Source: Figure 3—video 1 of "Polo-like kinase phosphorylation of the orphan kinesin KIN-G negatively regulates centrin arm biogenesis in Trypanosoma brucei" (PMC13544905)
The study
The authors ask whether a Polo-like kinase (TbPLK) acts on KIN-G, a kinesin of the parasite Trypanosoma brucei, and whether phosphorylation of particular residues in its motor domain changes how it interacts with microtubules and works in cells.

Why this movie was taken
It is the wild-type reference (label "WT") for a set of movies comparing KIN-G with versions carrying single amino-acid changes. There are no cells. Purified recombinant KIN-G was settled on a glass coverslip in a flow chamber, the chamber was washed, and Taxol-stabilised microtubules assembled from rhodamine-labelled porcine brain tubulin (red) were added in buffer containing ATP. KIN-G itself is not labelled. Single panel, confocal microscope, one image every 5 s; the printed clock (min:s) runs from 02:00 to 07:00, and imaging was started about 2 min after the microtubules were added. The caption gives a scale bar of 10 µm, but no bar is evident in the two frames seen.

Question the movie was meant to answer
With wild-type KIN-G on the glass, do microtubules attach to the surface, and do they move or stay still over time?

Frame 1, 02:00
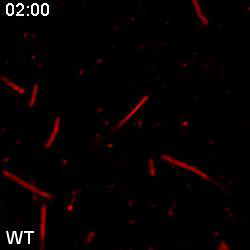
This is a gliding assay, which turns the cell's arrangement around: instead of a motor walking along a fixed track, KIN-G is held on the glass and its motor domains can grip microtubules landing from solution. Kinesins generally couple ATP binding and hydrolysis to cycles of microtubule attachment, force production and release. If surface-bound KIN-G completes such cycles productively, it should push each filament lengthwise, with the microtubule's polarity setting the direction. If it binds without stepping, filaments should stay put; if it binds weakly, they should wobble, diffuse or leave. Taxol suppresses growth and shortening, so displacement should not come from tubulin turnover.

About two minutes after addition, roughly nine microtubules lie near the surface, well separated and in varied orientations. Most are sharp along their length, consistent with capture by the unlabelled KIN-G, although nonspecific sticking to the glass could look the same. The central filament and the longer one beside the shortest rod each fade toward one end, probably because that end is unattached and rises out of focus, or because it moved during the scan. The scattered dots are probably short fragments or tubulin aggregates. One frame cannot show whether KIN-G is moving anything; this sets the starting positions.

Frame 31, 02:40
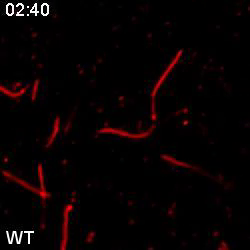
Surface-bound KIN-G is driving microtubules lengthwise, so these motors produce force as well as binding. The central filament advances toward its sharp end and more of its rear comes into focus, supporting the earlier idea that this end was unattached. The vertical filament glides past the tip of a motionless neighbour, and another enters from outside the field. Different headings beside stationary filaments rule out drift or flow.

Later, the central filament's front slows while its rear keeps advancing, and the middle buckles into a sharp bend. Motors behind are probably pushing against a resisting contact, perhaps an inactive KIN-G or a sticky patch. The dim gap at the bend could be a break or a lifted segment. The left-edge filament also buckles, its tip having barely advanced.

Two other filaments stay put, perhaps held by non-stepping motors or bare glass. The shortest rod swings onto its longer neighbour and is then lost, so some attachments are weak.

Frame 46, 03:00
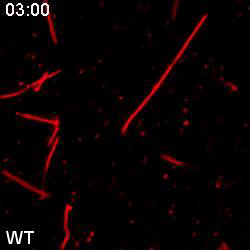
KIN-G keeps driving microtubules lengthwise, and several now escape what had stalled them. The central filament's rear disappears, then reappears in line behind a steadily advancing front. It probably came off its motors, straightened by its own stiffness and was recaptured. Its length is about unchanged, so the dim gap noted earlier was a lifted segment, not a break.

The left-edge filament also loses its buckle and slides across the motionless rod ahead, while the vertical one clears its stationary neighbour and reaches another short rod. Crossing filaments are thus not absolute barriers. A newly captured microtubule glides across that rod in a different direction; their overlap looks like a corner. The mixed headings fit motors following each filament's own polarity.

The lowest filament now kinks behind a fixed, hooked tip, suggesting motors push against a pinned front. The diagonal filament stays put, and the one to its right holds at one end while its free end drops out of focus, so attachment does not guarantee transport.

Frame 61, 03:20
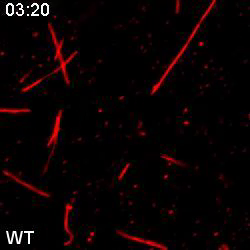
KIN-G now sustains transport on several microtubules. The central filament, free of its bend, advances by nearly equal steps until its front leaves the field, covering about a third of its length. A shorter filament glides in from the top at nearly the same pace in roughly the opposite direction. Gliding speed that depends little on filament length is typical of kinesins whose motors do not hinder one another.

The left-edge filament slows sharply while the entering one crosses it; its dim middle is probably lifted off the glass. The rod it slid over, motionless before, now glides away, so a stalled microtubule can be mobilised, perhaps by losing a sticky contact or gaining active motors.

The lowest filament's tip stays pinned while its rear is driven forward, deepening the buckle: motors still push against a block. Two more microtubules are captured; the shorter one pivots, then jumps and reorients, perhaps held by very few motors. The diagonal filament remains immobile.

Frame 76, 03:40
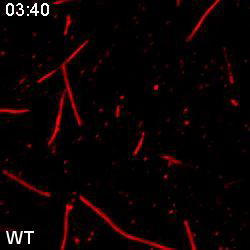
KIN-G keeps transporting several microtubules, but now at clearly different paces, which weakens my earlier suggestion of a common gliding speed. The central filament's rear follows its departed front out of the field, nearly twice as fast per step as the descending one that crosses its neighbour. Local motor number, inactive motors or sticky contacts probably set each pace.

The lowest filament's buckle snaps straight between two images while its hooked tip stays pinned. Motors at its rear probably let go, and the stored bending energy sprang it back.

The long bottom filament's raised portion settles onto the surface, then glides rear-last along its own curve, as expected when motors pull along the lattice. The slowed left-edge filament resumes before its crossing partner has cleared it, so the crossing alone did not hold it. A short rod advances, then stalls, while a tiny fragment hops and rotates, probably on very few motors. The diagonal filament remains immobile, and new microtubules continue to arrive.

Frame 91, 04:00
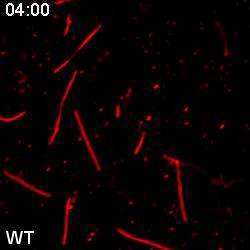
Surface-bound KIN-G keeps several microtubules gliding, and pace now varies within a filament as well as between them. The descending microtubule, the long bottom one and the one leaving near the top right advance in similar, steady steps, while the left-edge filament manages under half that. A second vertical filament, entering from the bottom, roughly doubles its step before its front reaches a short, blurred filament. Productive motors probably gained along its length, or a resisting contact was lost.

The lowest filament, long pinned, creeps past its hook, which stays behind, so the hook was probably a separate fragment or sticky spot. At the left edge, a microtubule that had mostly glided out of the field has stalled; its visible rear part bows by 03:50, probably pushed against a block beyond the field.

As the descending microtubule clears the first vertical one, that neighbour's front comes into view and advances by growing steps. Its rear still overlaps the immobile short rod, so the two look like one filament with a fixed lower tip. A short microtubule lands briefly, then leaves, a failed capture. The diagonal filament and several short rods remain immobile.

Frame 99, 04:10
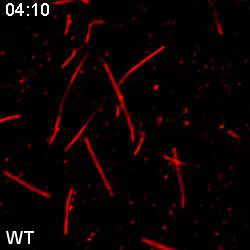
Surface-bound KIN-G keeps capturing and gliding microtubules, while resistance redirects some of its force into bending. The descending and long bottom filaments still advance at nearly equal, steady steps, and the first vertical filament's front moves on at a similar pace. The slow left-edge filament's rear keeps coming forward while its front barely moves; its middle dims and its forward part kinks, so motors behind probably push against a stuck front. The microtubule bowed at the left edge straightens by 04:05, then its visible rear withdraws toward the edge, so it has probably resumed gliding out.

The second vertical filament, from the lower edge, crosses the short blurred one, then stalls. Its middle vanishes and returns at nearly unchanged overall length, indicating a lifted segment rather than a break. The lowest filament, freed from its hook, speeds up.

A new microtubule touches down beside a stationary short rod, largely out of focus, then lies flat across the centre: capture probably began near one end and spread as more motors bound. Two aligned segments also appear across it, perhaps one filament with a raised middle. The diagonal filament stays immobile.

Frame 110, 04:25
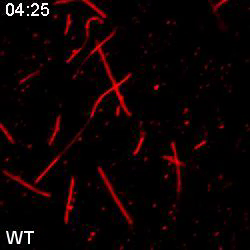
Surface-bound KIN-G drives the two aligned segments across the centre forward together, confirming them as one microtubule with a dim, probably raised, middle. Part of the middle comes into focus as the filament glides over its crossing neighbour. Both ends advance at similar steps, but the newly settled part lies in a curve, probably because motors gripped it slightly off line. The neighbour glides more slowly in a different direction.

The first vertical filament slides clear by 04:15 of the short rod its rear had overlapped, leaving the rod unmoved. The second vertical filament, stalled across the blurred one, does not resume: its upper tip creeps slightly farther, then stops, while its lower end fades in and out of focus, probably because it is loosely held there.

The left-edge filament's front remains stuck while its rear creeps forward, rounding its kink into a hook. In contrast, a tiny fragment reorients, then glides about as fast as the longest filament, so few motors can sustain that pace. The diagonal filament stays immobile.

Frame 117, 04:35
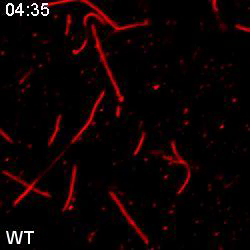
Surface-bound KIN-G keeps transporting filaments at different rates, and resistance ahead still turns some of that push into bending. The segmented microtubule advances steadily across the diagonal, stationary filament near the left edge without displacing it, and its rear follows the curve before clearing the slower crossing neighbour. Its dim middle travels with it instead of filling in, so this stretch may carry less rhodamine tubulin as well as, or instead of, being raised; my earlier lifting explanation is less certain.

Near the lower right, the second vertical filament, stalled across the blurred one, now bows sideways: its upper tip stays fixed while its lower end moves inward, probably because motors drive it against a pinned front. The left-edge filament's rear also creeps forward, widening its hook as the front remains held.

At the top, the first vertical filament meets a microtubule entering from the top; their apparent corner is an overlap, not a bend. The tiny fragment that had glided rapidly disappears from its path, probably detaching, so transport on few motors can be short-lived.

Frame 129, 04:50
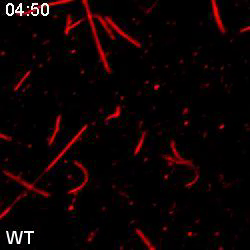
Surface-bound KIN-G still drives steady transport, and where a filament's front is held the same push becomes bending. The segmented microtubule keeps gliding until its front leaves the field. Its bright rear stretch keeps about the same length and the dim stretch moves with it, favouring sparser rhodamine labelling over lifting. The descending filament also glides out at the bottom, slightly faster, while the crossing neighbour advances more slowly the opposite way.

The lowest filament, freed earlier from its hook, now buckles just above the fixed spot it left: its upper end holds while its lower end is driven toward it. The sharp kink then relaxes into a smooth arc, so the lattice probably bent elastically rather than breaking. The lower-right bow deepens similarly.

The hooked left-edge filament opens. Its front escapes and runs beside the microtubule entering at the top, and by 04:50 its rear has swung off a bright spot that stays behind, probably a sticky contact. The first vertical filament dims, swings round and shrinks toward the top edge, probably lifting from the glass. A dim short rod sharpens, then begins gliding, suggesting that surface attachment came first.

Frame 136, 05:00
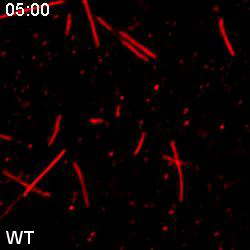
Surface-bound KIN-G keeps driving steady transport while both buckled microtubules release their strain. The arc at lower left and the bow at lower right straighten within one 5-s interval; each upper end stays fixed as the lower end springs outward. The freed ends are dim at first, then sharper, so the rear motors probably let go, elastic energy straightened the lattice, and motors regripped it. Recovery without fragmentation supports elastic bending.

The segmented microtubule's bright stretch, now crossing a stationary filament, keeps its length and pace, again favouring sparse rhodamine labelling over lifting. At the top, two microtubules glide side by side in the same direction, but the one behind moves about twice as fast and catches up. Pace is therefore set filament by filament, probably by motor engagement or drag.

In the centre, a corner resolves into a stationary rod and another that glides away, turns and slows, probably an overlap separating. The short rod near the left edge advances, then disappears within the field, probably detaching.

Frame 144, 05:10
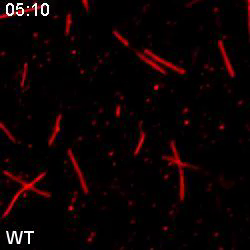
Surface-bound KIN-G frees one pinned microtubule while repeatedly loading another. The filament that sprang straight at lower left now glides, both ends advancing together in growing steps, so its front has probably escaped the contact that held it. Its lower-right counterpart, with its upper end still fixed, buckles again by 05:05 and is straight by 05:10. Rear motors thus seem to regrip, push against the same block and let go again, without visible lattice damage.

At the top, the parallel pair exchange roles. The microtubule that had been catching up slows to about half its earlier step, while the one ahead speeds up and pulls away at about one and a half times its neighbour's pace, without either visibly stalling. The one now behind carries a dim stretch forward between two bright ones, again suggesting uneven labelling; its length and gap match the once-hooked left-edge filament, so it is probably the same one, gliding freely since it escaped. At lower left, the other segmented filament's bright part follows its dim leading part with nearly unchanged length.

The short central rod that had slowed vanishes, probably detached. Another short rod appears near the left edge, then shifts by about its own length: rapid gliding or release and recapture.

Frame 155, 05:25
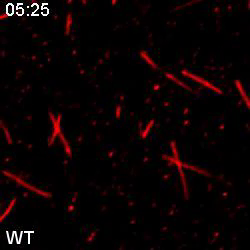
Surface-bound KIN-G sustains gliding across obstacles, while the pinned filament at lower right repeats its cycle of loading and release. The microtubule recently freed at lower left slides onto a stationary rod and across it without slowing or displacing it. The lower-left segmented filament likewise clears its immobile neighbour. Crossings seem weak barriers here compared with a held front.

The lower-right filament's rear curls inward by 05:15 with its upper end still fixed, then springs straight by 05:20 and stays so. The block persists, and motors behind probably regripped and let go again. The rod it crosses shows more of its dim end, probably as that end settles nearer the glass.

At the top, the faster filament outpaces its segmented neighbour, whose gap travels with it, still fitting uneven labelling. A separate filament nearby matches the faster pace.

In the centre, a paused short rod starts moving lengthwise, leaving a faint fragment behind. The short rod near the left edge shifts again, then disappears, probably detaching.

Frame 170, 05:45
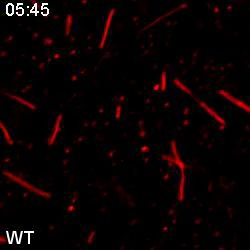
Surface-bound KIN-G keeps pushing microtubules at steady paces, while new filaments join and weakly held ones leave. At the upper right, the segmented filament and its neighbour now advance almost equally, so the earlier difference was not a fixed property of either; motor engagement or drag probably changed. A thin, dim line now joins the two bright segments at constant spacing, supporting one microtubule with sparse labelling.

The filament crossing the rod at left clears it without moving it. Its leading tip kinks sharply at 05:40, then realigns; an unsupported tip probably swung before motors recaptured it. The short central rod also turns as it glides past a fixed spot, slightly outpacing the long filaments.

At lower right, the pinned filament bends at its crossing by 05:30 and holds that shape instead of springing free, probably because its rear motors now stall. The crossed rod's far half vanishes at 05:45: probably lifted, though breakage is possible. Near the top, a short filament lands, shifts and disappears within about 10 s, while another glides in steadily.

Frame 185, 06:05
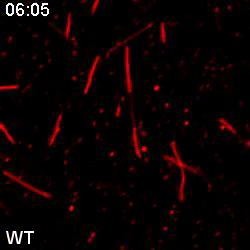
Surface-bound KIN-G keeps gliding microtubules and captures a new long one, whose attachment probably spreads rearward from its leading part. That part appears in the centre, blurred and tilted, by 05:55; it then advances and swings into line as a dim middle and brighter rear come into view. The dim stretch could be sparse labelling or still-raised lattice.

The upper-right segmented filament bends its front near a fixed spot, then straightens and slides out without slowing at its rear, so this contact was only a weak obstacle. A short filament's leading tip also kinks and realigns during steady gliding. The dim diagonal filament at the top gradually speeds up.

At lower right, the crossed rod's far half returns by 05:50 and later partly fades, favouring a lifting end over the breakage I considered. The pinned filament stays bent across it. A left-edge microtubule repeatedly curves and straightens with little tip progress, probably loading and releasing motor force. The filament that cleared the left rod vanishes within 5 s, probably detaching.

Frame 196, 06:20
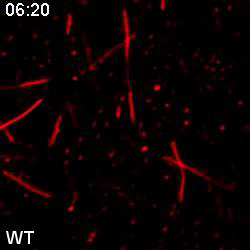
Surface-bound KIN-G keeps the newly captured long microtubule gliding at a nearly constant pace. Both bright ends advance with the dim middle, whose length barely changes even as the filament moves well along its path. This favours sparse rhodamine labelling over the still-raised lattice I had left open. Its front crosses the dim diagonal filament without slowing. The diagonal filament advances less after 06:10, perhaps from added drag or fewer productive motors.

At the left edge, a microtubule trailing a dim stretch glides in steadily. Another enters by 06:10 and crosses the little-moving rod, covering about one and a half times as much ground per image along a curved path, so pace still varies by filament.

Attachment remains reversible. A long filament appears sharply near the lower left at 06:15 and is gone by 06:20. The short filament beside the diagonal one glides until 06:15, then only a faint, tilted trace remains nearby, probably the detached filament. At lower right, the pinned filament stays bent, while the crossed rod's loose end fades, then shows farther out, as expected for an unanchored end.

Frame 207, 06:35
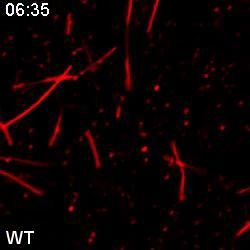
Surface-bound KIN-G regrips a microtubule and moves it at once. The faint trace left at 06:20 among the short rods becomes a sharp filament by 06:25, matching in length and place the short filament last seen gliding there, so it is probably the same one. It then glides on a new heading in nearly equal steps: weakened grip let it swing, and motors rebound it.

At lower left, the diagonal filament that had lain still since the start begins to slide along its own axis between 06:30 and 06:35, so even long-lasting stillness can be reversed. The long filament beside it shows again along the same line as at 06:15, so it was probably still held near the edge with its far part lifting, rather than lost.

At the left edge, the curved filament keeps a steady pace. Its dim-stretched neighbour roughly doubles its step, probably by gaining productive motors or losing drag. Their tips meet as an apparent corner at 06:30, then cross without stalling. The long central one glides out steadily.

The dim diagonal filament at the top pauses after 06:25, then its rear advances more than its front. A separate faint trace crossing it stays in place, probably tethered at one end. At lower right, the pinned filament stays bent, while the crossed rod's loose end repeatedly fades and returns.

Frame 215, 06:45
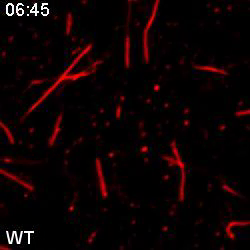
Surface-bound KIN-G keeps several microtubules gliding steadily, while near the lower right corner it loads a new buckle. There, a filament entering from the edge holds its front nearly in place as its rear keeps coming, rounding the lattice into a hook: motors behind probably push against a pinned tip. At lower left, the diagonal filament, still for most of the movie, keeps sliding out by equal but short steps, so motors now move it slowly. The long filament beside it sharpens at 06:40 and dims again on the same line, as a partly lifted, tethered filament would.

At the left, the curved microtubule's rear advances out of the edge. Its front dims at 06:40, and by 06:45 the filament lies straight, with a faint rear, so its ends probably lost some motors and elastic stiffness straightened it. Its segmented neighbour keeps moving alongside the overlap.

At the top, an entering filament bends onto a new heading without slowing and passes the departing segmented one in the opposite direction, again fitting polarity-guided transport. The recently regripped short filament also sustains its pace.

At lower right, the crossed rod's loose end extends farthest at 06:40, then disappears as a short rod appears near its former tip. This could be its end with the middle lifted, a broken piece or a new arrival. Another microtubule lands at upper right by 06:45.

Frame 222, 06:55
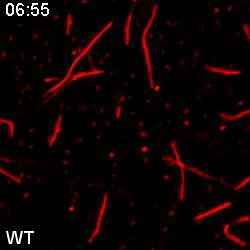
Surface-bound KIN-G keeps productive filaments moving and speeds up one that had long been still: the lower-left diagonal filament slides farther out with lengthening steps, probably as more motors work productively or a restraint is lost. The opposing filaments at the top advance in nearly equal, steady steps; the entering one threads through the same bend, as expected when motors along its length guide the lattice. The upper-right arrival glides within 10 s, slowly at first. The long left-edge filament sharpens at 06:50 and fades by 06:55, as it has done before along the same line, so it is probably tethered with a free part that dips onto the glass and lifts.

The short lower filament carries on from its former tip on a new heading while its rear swings sideways, so that rear probably detached before motors regripped it.

Near the lower right corner, another microtubule is lying flat by 06:50 and gliding by 06:55. The hook's tip beside it now advances around its bend, so it was at most temporarily pinned. At the left edge, another front stays nearly fixed as the lattice folds into a corner, probably under push from behind. The crossed rod's far half reappears along its earlier line, favouring lifting over breakage; the short rod seen near its tip may instead have been the new arrival landing.

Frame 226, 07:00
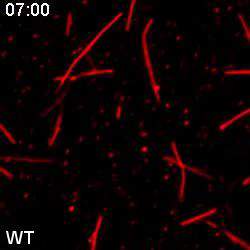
Surface-bound KIN-G ends the recording still transporting microtubules, and three bent filaments straighten within 5 s. The left-edge corner unfolds as its tip advances only modestly. The lower-right hook's rear swings out behind its leading part, and the bent right-edge filament also straightens. Motors probably let go locally and let elastic lattices recoil.

The lower-left diagonal filament, still until 06:30, has now almost left the field, its latest step about twice its first. The opposing filaments at the top again advance in nearly equal steps, one passing over a fixed spot, while the lower filament moves about one and a half times as far. The crossed pair and several short rods stay put, although the crossed rod's far end fades again. The long filament at the left edge shows once more on its usual line, blurred, fitting a tethered filament that lifts and settles.

Wild-type KIN-G on glass therefore captures microtubules and moves many of them lengthwise. Others remain still or detach, but the diagonal filament shows that stillness lasting over four minutes can end in gliding, so it need not mean permanent sticking.

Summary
Surface-held KIN-G captures microtubules from solution and, where its motors engage productively, pushes them lengthwise, probably through its ATP cycle. From 02:00 to 02:40, filaments moved on different headings beside stationary ones, which rules out drift or flow. Mixed headings fit each filament's own polarity guiding transport.

Gliding continued to 07:00 as new filaments arrived and others left, with more on the glass at the end than at the start. Filaments began moving within about 10 s of landing or regripping (06:25, 06:55), while brief captures failed. Paces differed between filaments and changed within one, probably with motor engagement or drag.

Where a front was held, motors behind turned their push into bending. Filaments buckled and sprang straight at 03:30, 04:55, 05:10 and 05:20, apparently without breaking. Crossings usually offered little resistance.

The crossed rod at lower right kept one end fixed from 02:00 to 07:00 while its other end came and went. The long diagonal filament at lower left lay still until 06:30, then slid out along its own axis and had almost left by 07:00.

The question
Yes: with wild-type KIN-G on the glass, microtubules attach and many glide lengthwise, while some stay still, pivot or leave. The sequences up to 02:40, 03:20 and 04:25 show directed advance; those around 05:10, 06:20 and 06:55 show it persisting. The crossed rod shows lasting attachment without transport.

This movie alone only partly shows the cause. In the companion movie of the T301D version, the field stays almost empty of filaments over the same clock times, which argues against plain glass holding most of those seen here, provided similar numbers were added. Earlier work found that KIN-G gliding stops with AMP-PNP or a motor-dead mutation and that the motor heads for microtubule plus ends (PMC11633155), so minus ends probably lead here; polarity is unmarked in this movie.

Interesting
1. The second vertical microtubule, pinned at lower right since about 04:25, buckled and straightened repeatedly (04:35–05:20), then stayed bent from 05:30 to the end. Rear motors probably regripped and released before settling into a stall. I am confident of the shape changes, less so of the cause. Faster imaging with labelled KIN-G could show release; an optical trap could measure stall and detachment forces.

2. Filaments changed pace without an obvious obstacle. Of two parallel neighbours at the top, the rear one was twice as fast around 04:55, the front one pulled ahead by 05:10, and they nearly matched by 05:45. Motor number, inactive KIN-G or drag could be responsible. The variation is clear, its source a guess. Measuring speed against filament length across KIN-G densities would help.

3. Stillness was reversible in both directions. A left-edge rod started by about 03:05 and stopped again near the top by 03:40; a central rod still since about 03:30 started by 05:25; the diagonal filament started after more than four minutes. I am sure of the transitions, unsure of the mechanism: a sticky contact lost or motors becoming active. Motor-free glass, and ATP washout followed by return, could separate motor grip from nonspecific contact.

